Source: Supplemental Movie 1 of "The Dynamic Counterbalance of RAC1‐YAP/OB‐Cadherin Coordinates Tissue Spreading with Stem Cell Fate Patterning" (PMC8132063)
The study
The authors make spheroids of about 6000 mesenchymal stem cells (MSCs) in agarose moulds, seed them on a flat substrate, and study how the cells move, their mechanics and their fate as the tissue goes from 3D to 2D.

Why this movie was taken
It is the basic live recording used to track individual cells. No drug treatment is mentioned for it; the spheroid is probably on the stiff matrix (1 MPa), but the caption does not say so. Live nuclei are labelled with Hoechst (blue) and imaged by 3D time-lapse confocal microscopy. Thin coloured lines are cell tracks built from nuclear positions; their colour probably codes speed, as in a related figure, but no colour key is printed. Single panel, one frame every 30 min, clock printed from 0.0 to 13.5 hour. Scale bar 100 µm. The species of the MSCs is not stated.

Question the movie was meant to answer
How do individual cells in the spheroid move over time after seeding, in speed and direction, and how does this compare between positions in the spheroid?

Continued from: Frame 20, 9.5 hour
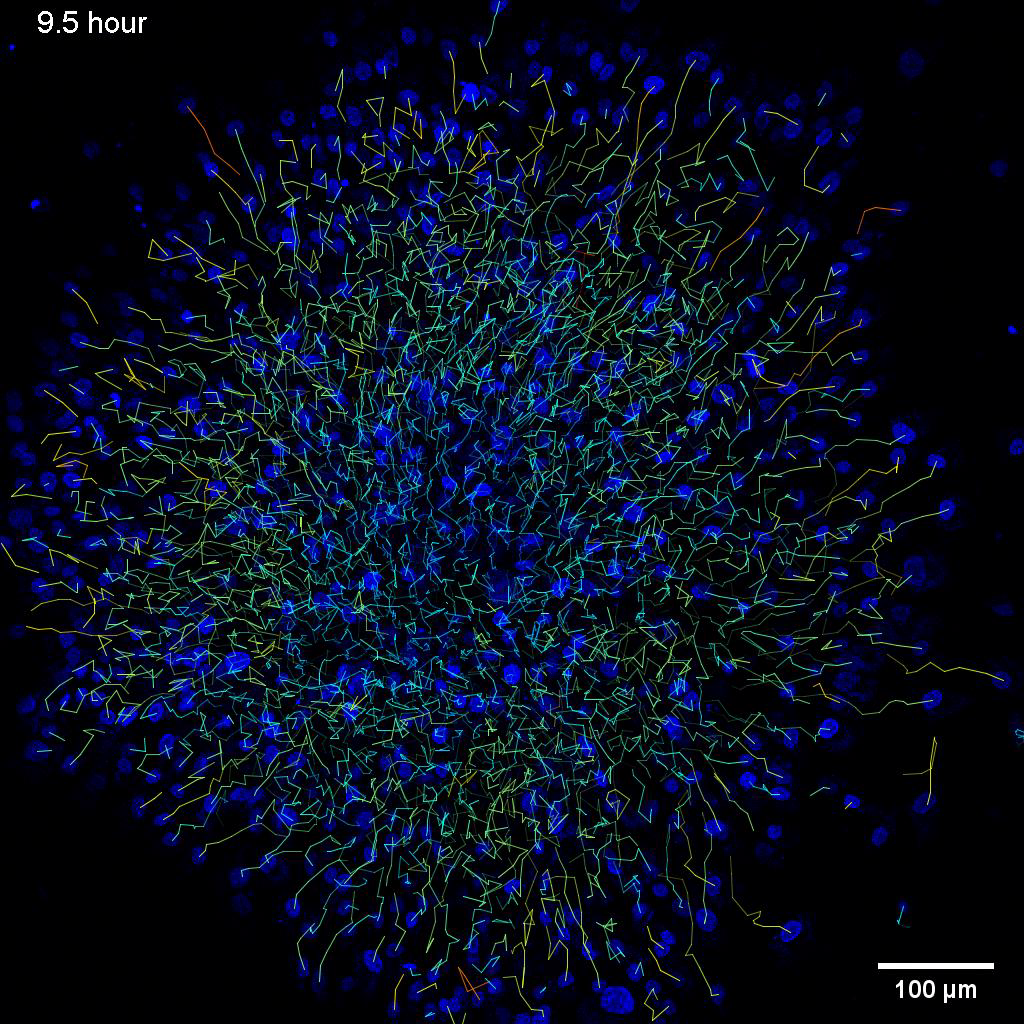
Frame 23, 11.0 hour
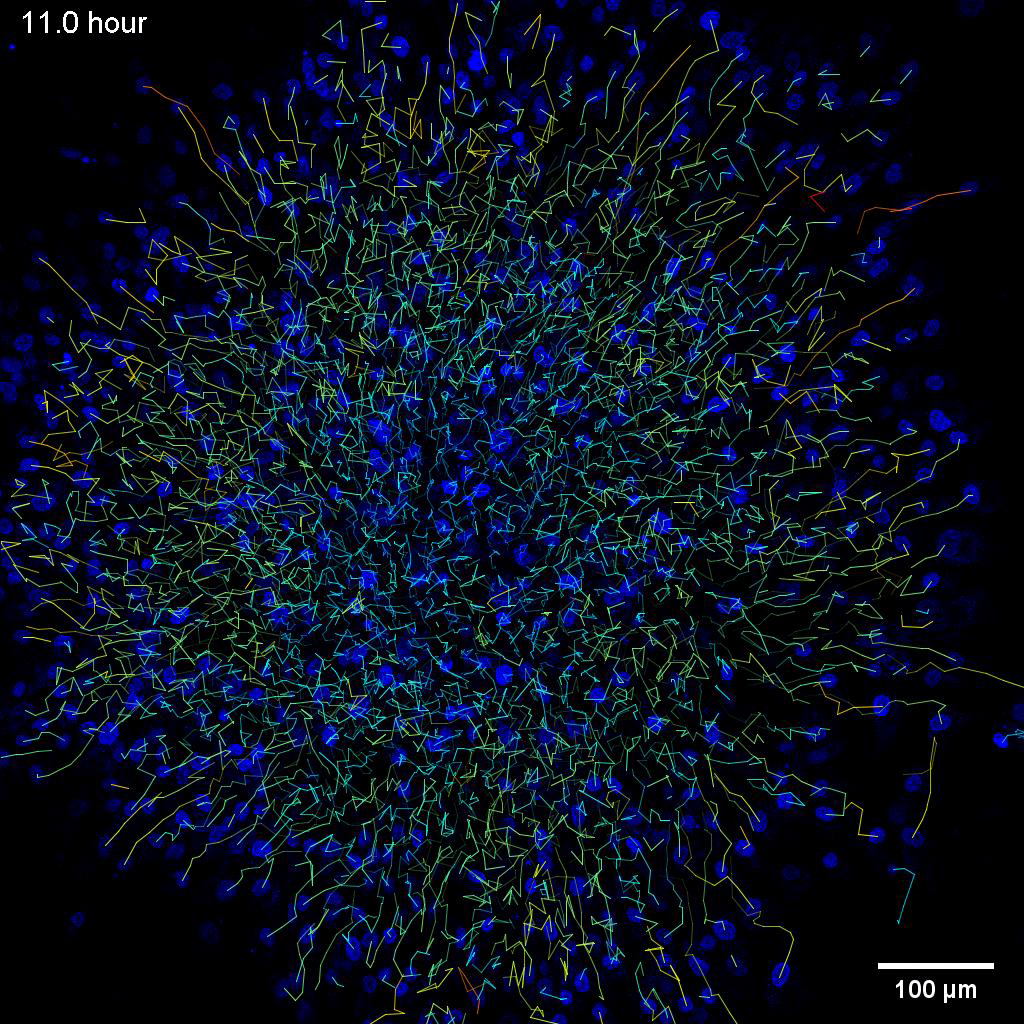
The MSC tissue is still spreading, but the slowdown lies mainly behind the front: cells left in the centre are settling while the rim keeps crawling. Nuclei 100 to 150 µm from the centre, which earlier shifted about 6 to 9 µm per half hour, now shift about 3 µm, and those further in 2 µm or less. Outer nuclei still step about 14 µm. The quiet core is therefore widening. Visible core nuclei are also roughly a third fewer than at the start, so tighter packing is unlikely to explain it; steadier adhesion or lost polarity may, although cells could also have left this optical plane.

At the rim, several tracked leaders on the scout-facing flank gain only about 15 to 20 µm per hour, while the fast upper-right cell straightens after its bend and covers about 60 µm. Leaders still repolarise: one on the scout-facing flank stalls and turns sideways, and another at the lower right bends sharply, then travels about 40 µm. A follower behind the stalled leader covers about 40 to 50 µm along nearly the same path, perhaps using vacated space or matrix the leader left behind; neither is labelled.

The tracked scout keeps its reversed heading for another 30 µm, so its polarity has lasted about three hours without a crowd behind it.

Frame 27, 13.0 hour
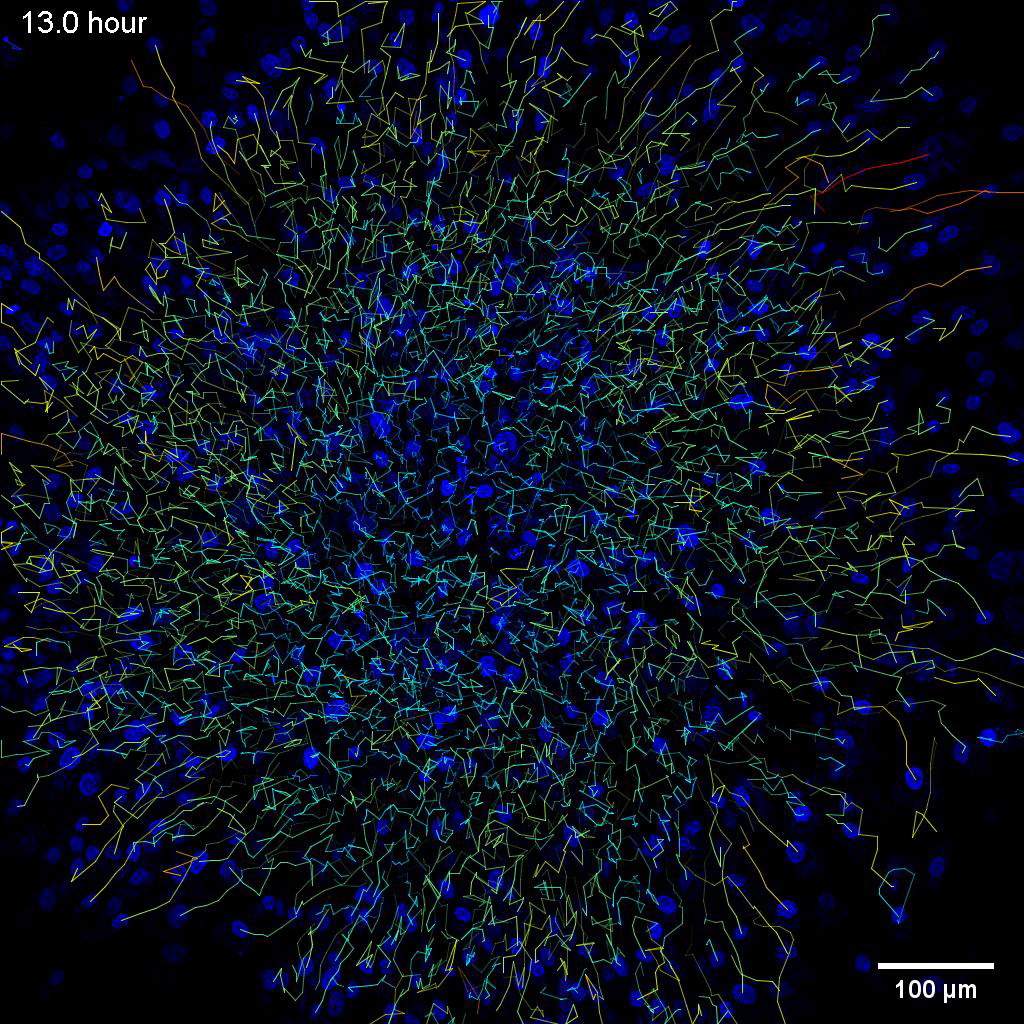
The MSC tissue keeps spreading and its rim shows no uniform slowdown, although cells now leave the field on several sides, so full front advance can no longer be measured. Leaders at the lower left move outward about 45 to 65 µm in two hours, near their earlier pace. At the upper right, one rim cell covers roughly 70 µm and another about 100 µm after a sharp turn, if its track is linked correctly.

A leader at the lower right swings from outward to along the margin and travels nearly 70 µm, so repolarisation need not cost speed. At the lower left, one track instead folds back on itself among close neighbours; if linked correctly, rapid steps there yield little net migration. Persistence, probably set by how long a cell keeps one dominant protrusion, therefore matters as much as speed.

Untracked nuclei populate more of the upper-left surroundings, consistent with dispersal beyond the tracked rim. Core nuclei are sparser than at the start, yet still shift only about 2 µm per half hour, against 13 to 14 µm in the outer tissue. Relief of crowding has therefore not set them moving, which weakens caging by neighbours as the whole explanation.

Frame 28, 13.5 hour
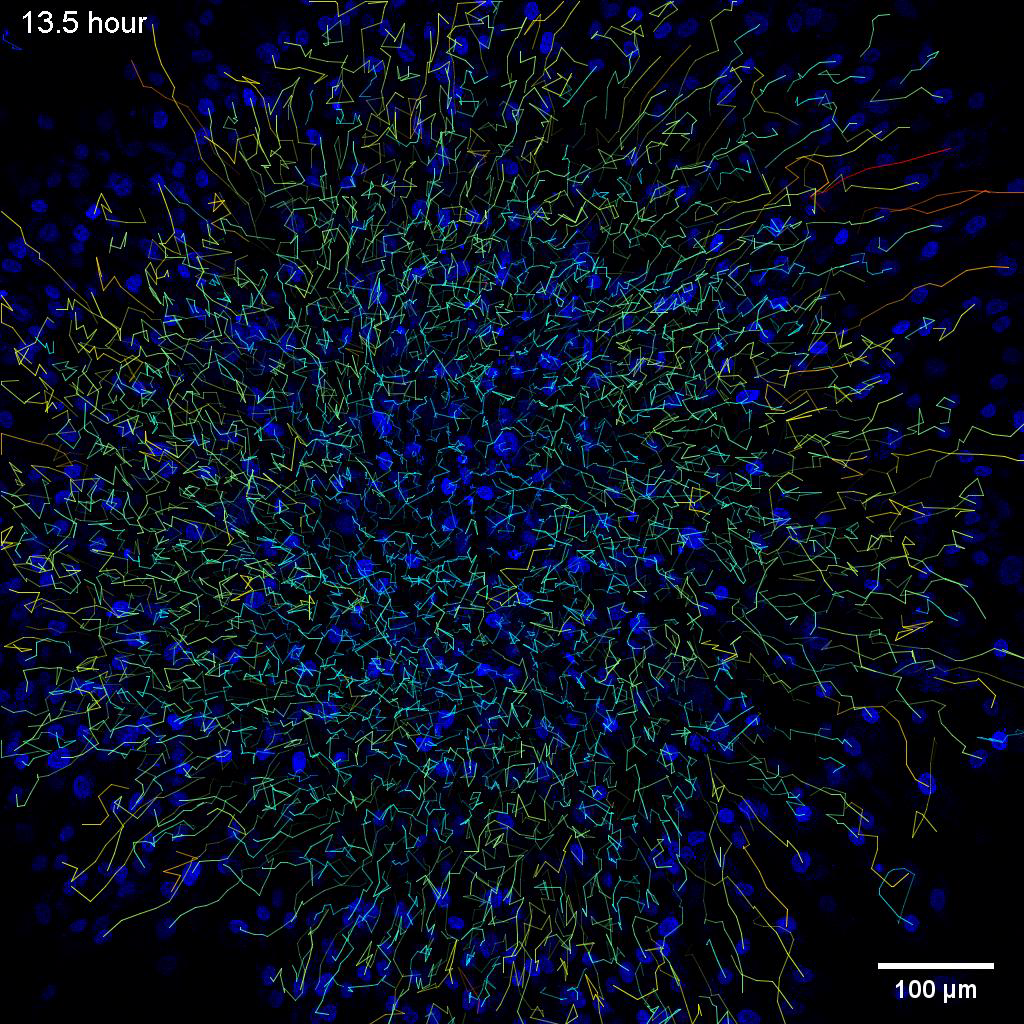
The MSC tissue ends the recording still spreading, with no sign of arrest at the rim, and a steep gradient in motility from core to rim. In this half hour a fast rim cell at the upper right gains about 20 µm along a nearly straight path, its neighbours about 15 µm, and a lower-left leader about 20 µm, or 30 to 40 µm per hour. At the upper left, dispersing cells shift outward by about 10 to 20 µm.

By contrast, nuclei in the core typically move only about 2 µm. Nuclear positions show this without relying on track linking, which exaggerates motion there: fresh track segments in the core are around 5 µm long. The core is therefore truly quiet. Why is less certain, because its visible nuclei are now more than a third fewer than at the start and yet they move less. Neighbour contacts and matrix may still restrain core cells, or they may have settled on the substrate without a free side to polarise toward.

Outward bias therefore depends on position, although individual rim cells still vary in speed and persistence. Hoechst cannot separate free-edge traction from pressure behind as its cause.

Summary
Mesenchymal stem cells in a cohesive spheroid use the flat substrate to turn a compact tissue into a spreading one. Cells at the rim have free substrate ahead, so they can probably polarise and pull through integrin adhesions. In other work, unconfined aggregates spread until only a monolayer remains (PMC11285874). At 0 h the main body is about 300 µm across, with a looser lobe on one flank. By 2 h the rim is advancing and the lobe is merging. Until about 8.5 h the front moves at about 25 µm per hour on average, and the tissue is roughly 660 µm wide at 5.5 h. By 4 h, rim cells on the former lobe's flank have become scouts ahead of the front. Visible nuclei rise from about 220 to about 600, too many for division alone, so upper layers probably feed the base. Leaders stall, turn and recover individually, so the edge advances unevenly but without arrest. Between 8.5 and 13.5 h cells leave the 880 µm field, hiding the true front. Meanwhile the core thins and grows quieter, and the quiet zone widens. Traction, adhesion and pressure are not labelled, so the mechanism is inferred.

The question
Rim cells move faster and straighter, mainly outward, whereas core cells move little and without clear direction. In half an hour, nuclei in the outer tissue shift about 12 to 17 µm throughout. Those within 100 µm of the centre shift about 5 µm at first and about 2 µm from 8 h on. Outward motion rises gradually from core to rim rather than being confined to the leaders. The radial tracks at 5.5, 7.5 and 11.0 h show the direction best. Position biases motion rather than fixing it, since some rim cells turn or fold back. The movie answers clearly for direction and for the rim-core contrast in speed. Limits are the missing colour key, untracked or departing leaders, mislinked tracks that inflate core motion, and unseen vertical movement.

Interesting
1. The early scouts come from the rim of the former loose lobe, where nuclei can be followed leaving the tissue between 3 and 5.5 h. Weaker cohesion there may have eased escape. Confidence is good for their origin and low for the cause. Test by labelling cadherins and tracking spheroids with and without lobes.

2. The scout tracked from 6 h turned along the margin, nearly reversed, then kept that heading for about three hours. A lone cell may sustain polarity without a crowd behind it, perhaps guided by its own matrix trail. The turn is fairly certain, but this is one cell. Test by imaging actin and fibronectin in many scouts.

3. Core cells slow down while the core becomes less crowded, the opposite of what release from caging would predict. They may settle and adhere where no free side polarises them, or mobile cells may leave first. Confidence is moderate, because only one plane may be seen and the nuclei dim. Test with full 3D tracking, and by wounding the core to give its cells a free edge.

4. The belt of outward motion deepens in step with the tissue radius. Relay from leaders to followers could do this, but so could stretching of the whole sheet. Confidence is moderate. Test with leader ablation and traction or ERK reporters.

